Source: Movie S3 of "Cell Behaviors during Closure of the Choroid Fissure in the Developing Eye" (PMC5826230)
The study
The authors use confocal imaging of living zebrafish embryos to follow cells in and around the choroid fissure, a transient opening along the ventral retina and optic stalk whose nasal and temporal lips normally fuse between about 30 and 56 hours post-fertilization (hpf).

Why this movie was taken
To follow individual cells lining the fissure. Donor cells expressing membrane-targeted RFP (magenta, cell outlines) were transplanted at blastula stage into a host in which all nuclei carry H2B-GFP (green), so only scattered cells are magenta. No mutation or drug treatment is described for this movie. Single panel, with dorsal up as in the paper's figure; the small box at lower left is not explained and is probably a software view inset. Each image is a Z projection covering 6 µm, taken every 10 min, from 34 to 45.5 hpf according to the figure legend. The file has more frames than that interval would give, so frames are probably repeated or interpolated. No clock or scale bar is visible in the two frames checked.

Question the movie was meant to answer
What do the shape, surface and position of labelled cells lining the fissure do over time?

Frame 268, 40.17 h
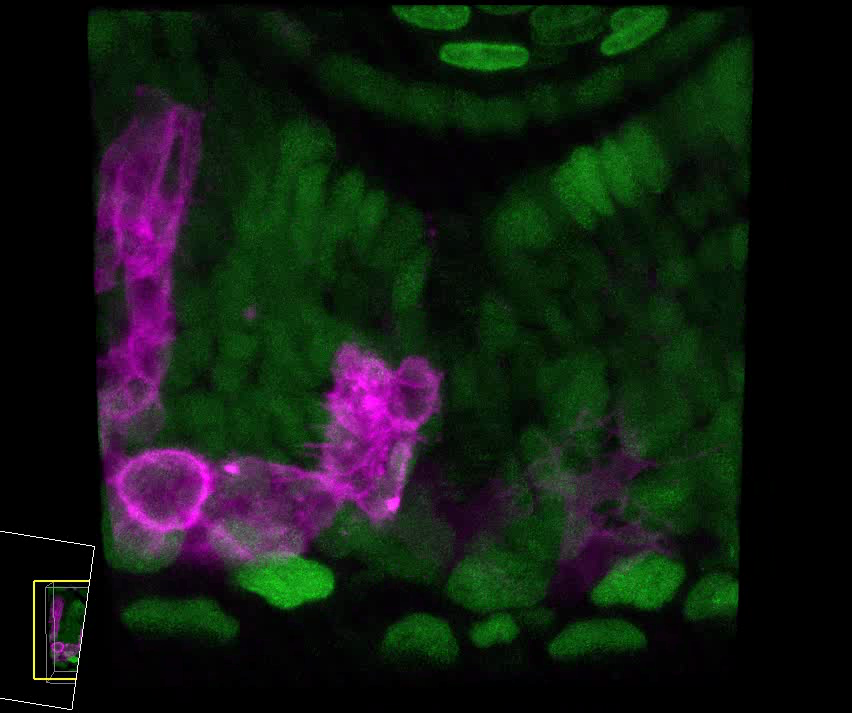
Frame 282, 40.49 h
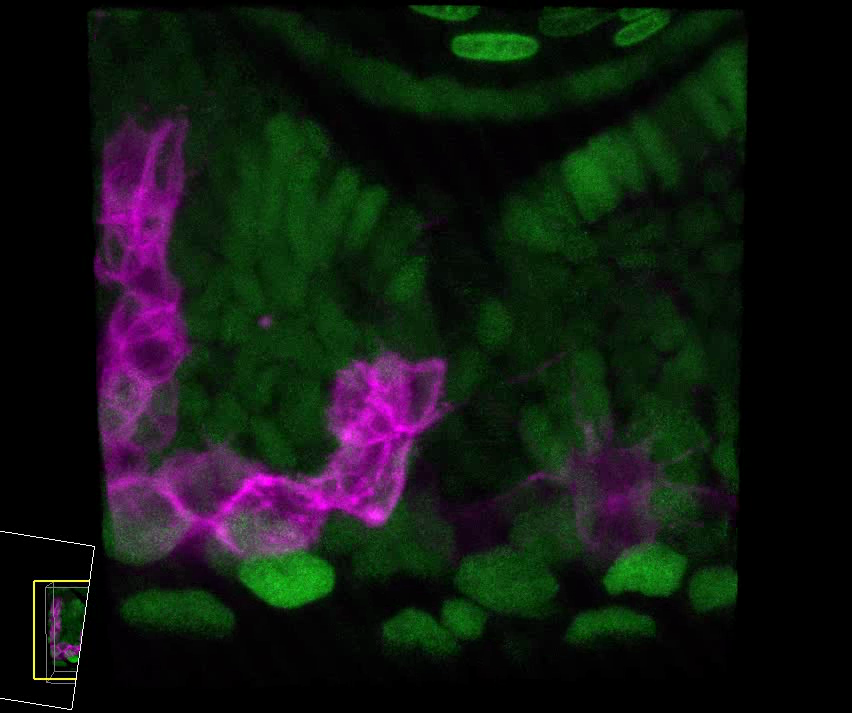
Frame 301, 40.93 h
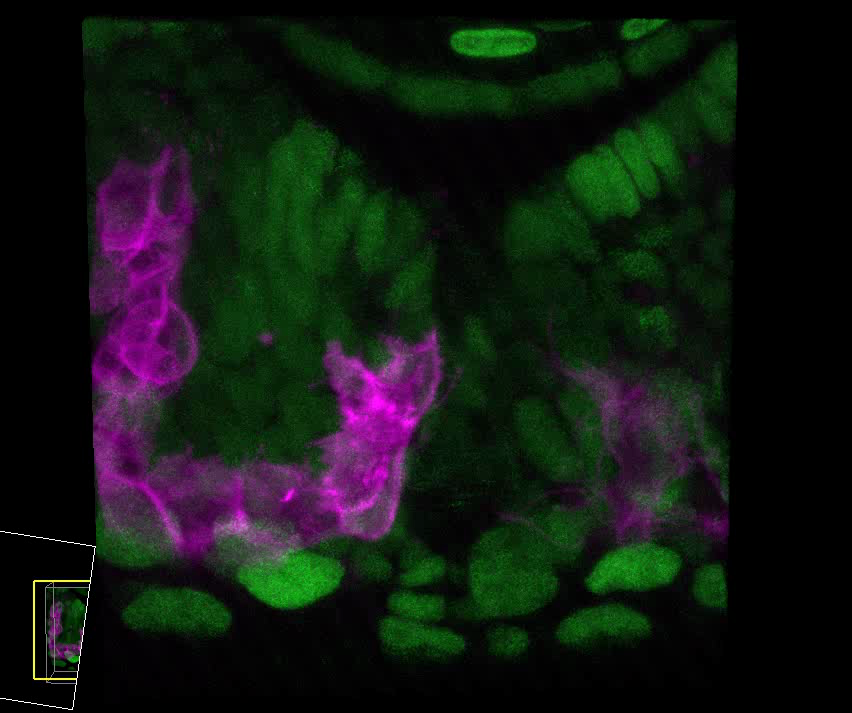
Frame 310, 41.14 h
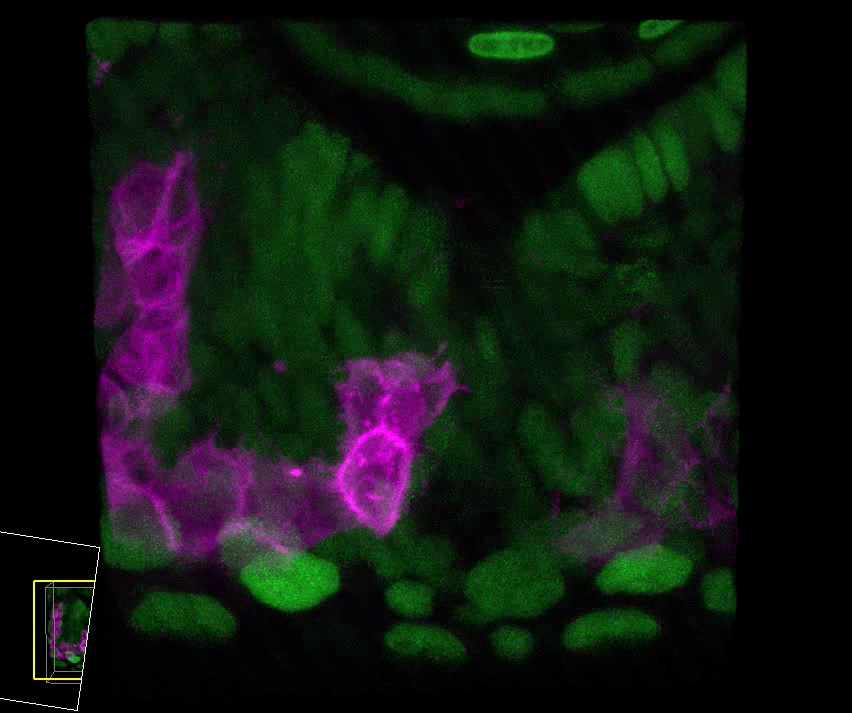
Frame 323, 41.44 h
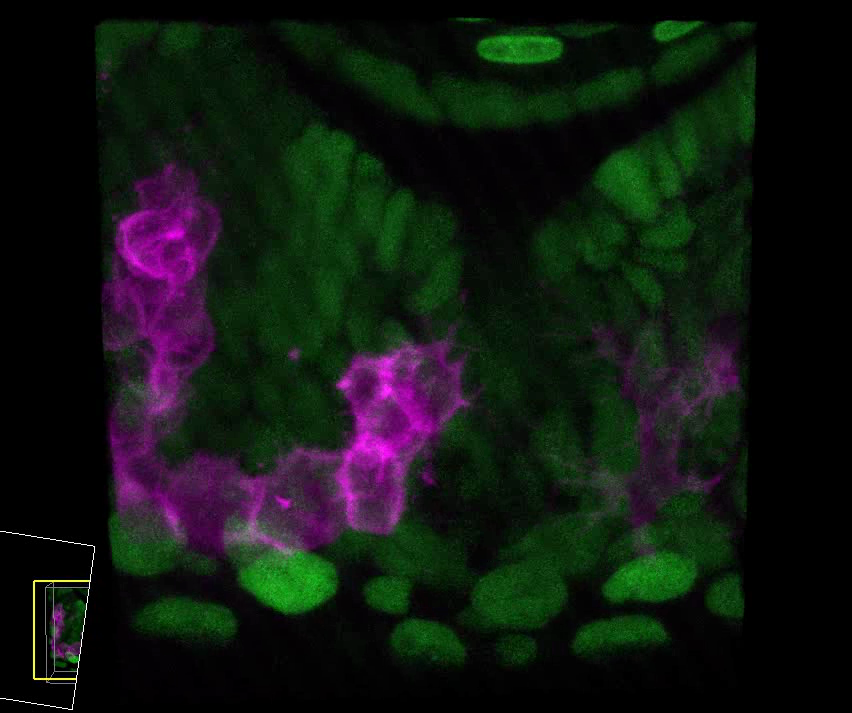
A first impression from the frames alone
An isolated RFP body travels ventrally through unlabelled retina toward the polygonal sheet. Seen: one small RFP body, with no visible link to any donor cell, lies among host nuclei at 40.17 h. It recurs at progressively more ventral positions through 41.14, 41.69 and 42.52 h, ending about one nuclear length lower by 42.87 h. Nuclei beneath the sheet shift slightly the other way, so drift does not explain it. A second speck sits just above the sheet from about 41.69 h, and at 43.19-44.8 h specks are mostly at the sheet surface. Established: neuroepithelial cells can take up dying neighbours, and midbodies or membrane particles can be released. Inference: donor membrane may be carried inside a host neuroepithelial cell toward the retinal face next to the sheet, for release or uptake there. It could also be the tip of a thin donor process crossing the slab. The notes do not describe it.

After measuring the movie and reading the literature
A membrane speck crosses retina to outer face
In one fish embryo, one isolated speck of donor-cell membrane, about one micrometre wide, shifted about 13 micrometres over several hours through unlabelled retina toward a donor cell sheet on its outer side and then hovered near it without visibly merging for good; what moved it is unknown.

In this chimaeric eye, donor cells with red membranes form a column, a ventral sheet and a cluster at the fissure lip. They surround retina whose own cells show only green nuclei. Within it lies a single red body about 1 µm across.

The file shows one recording twice, without and then with green. The "40-43 h" labels are therefore wrong: the trip begins near 34 hpf. Counting 84 time points, the interval is about 8-10 min.

One body in one embryo made this trip. It gives the longest isolated track in an automatic census, with no visible stalk. Its gap to the sheet falls from about 140 to 22 px, roughly 13 µm, while the sheet edge stays put. Step by step it moves 90 px against 13 px for the nuclei around it. Chained tracking of neighbouring patches is less kind: most shift ventrally by 35-67 px, so part of the trip may be shared with the tissue. No patch moves as far as the body.

The path includes a pause, a reversal and one faster run of about 8 µm in under an hour. Around t48-62 the body hovers about 2 µm above the sheet. The track is not perfect: it dims or vanishes at t22-25, and spots at t30, t39 and t44 lie far from their neighbours. At t63 and t70 the speck, if the same, is farther from the sheet again. A second speck in the same lobe is a different object and did not cross.

By the paper's scheme, ventral here is the apical, RPE-facing side. The simplest reading is a detached scrap of donor membrane, in or between host progenitors, shifted by their ordinary movements. Retinal nuclei wander and make short apical runs before division, and endosome position in these cells follows the nucleus. The body does sit against a bright elongated nucleus before its fast descent, but I could not follow that nucleus securely to mitosis. A perpendicular thin process, or several specks confused as one, remains possible.

The passages read do not mention the body, and the enlarged panels of Fig 1H do not show or mark its trip. Video4 contains a similar punctum with no clear sustained trip. Later Müller glia are known to handle dying-cell cargo; I found no report of such a trip among progenitors.

No marker for host membrane, phagosome or midbody exists here, and the raw stack is not available. Uptake, carriage and delivery are untested. The net approach to the sheet stands as one case; the route for release or uptake is only possible.

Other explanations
1. Tip or cross-section of a thin donor process: 15%. For: filopodia on surrounding donor cells; dimming shows depth changes. Against: an oblique process in a 6 µm slab should draw a line, and none is seen. Only the raw stack would settle it.

2. Several specks taken for one: 15%. For: gaps at t22-25 and t46, jumps at t27-28, t30, t39 and t44, and a second speck in the same lobe. Against: few other persistent specks in the census (two more tracks of 3 detections each, elsewhere); similar brightness and position on both sides of most gaps. The stretch t0-21 alone is nearly unbroken and already shows about 40 px of approach.

3. Carried by a motile host phagocyte: 8%. For: the paper says macrophages were occasionally seen around the fissure. Against: slow net motion, no obvious accompanying motile nucleus.

4. Tissue flow, drift or projection change alone: 2%. Some shared ventral shift is possible, but the sheet edge is stationary and every patch moves less than the body.

5. Directed transport ending in release or uptake by the sheet (first reader's strong form): a sub-case of the best reading with no observed delivery (0 of 1).

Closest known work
Nearest opened: PMC7900515 (keyword passages): Rab5 and Rab11a endosomes in zebrafish retinal progenitors shift apicobasally with nuclear position. Same: tissue, mosaic transplants, bodies whose depth changes. Differs: a cell's own endosomes. Left as new: one donor-membrane speck followed for hours through unlabelled progenitors.

PMC2791877 (keyword passages): zebrafish retinal nuclei move stochastically apart from short persistent runs, apical ones before mitosis. Same: pauses, reversals, an apical run. Differs: nuclei; apical runs last 5-30 min.

PMC10820749 (keyword passages): Müller glia in larval zebrafish retina engage, sometimes degrade dying cells, even in the apical process, and pass cargo to microglia. Differs: later stage, glia, phosphatidylserine-marked targets.

PMC7538155 (abstract opening only): nuclear crowding and diffusion in zebrafish retina.

PMC13435825 (abstract opening only): review of midbody remnants as large vesicles.

Eight searches found no report of an isolated membrane fragment tracked through embryonic neuroepithelium to the RPE-facing side; the search covers titles and abstracts only.

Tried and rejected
Chained registration of the retina window and of single patches was unstable; its host shifts are reported as evidence against, not discarded. The second speck being the main body arriving is rejected, since both are visible together in several time points from t24 to t34. The replay of the series is not the source of the trip, which lies wholly within each pass. Merging with the sheet: the speck touches the edge in some frames but is separate afterwards; after t62 its identity is uncertain. The automatic Video4 tracker failed to link its obvious punctum, so it was followed by local maximum; frames after 19 are unreliable.

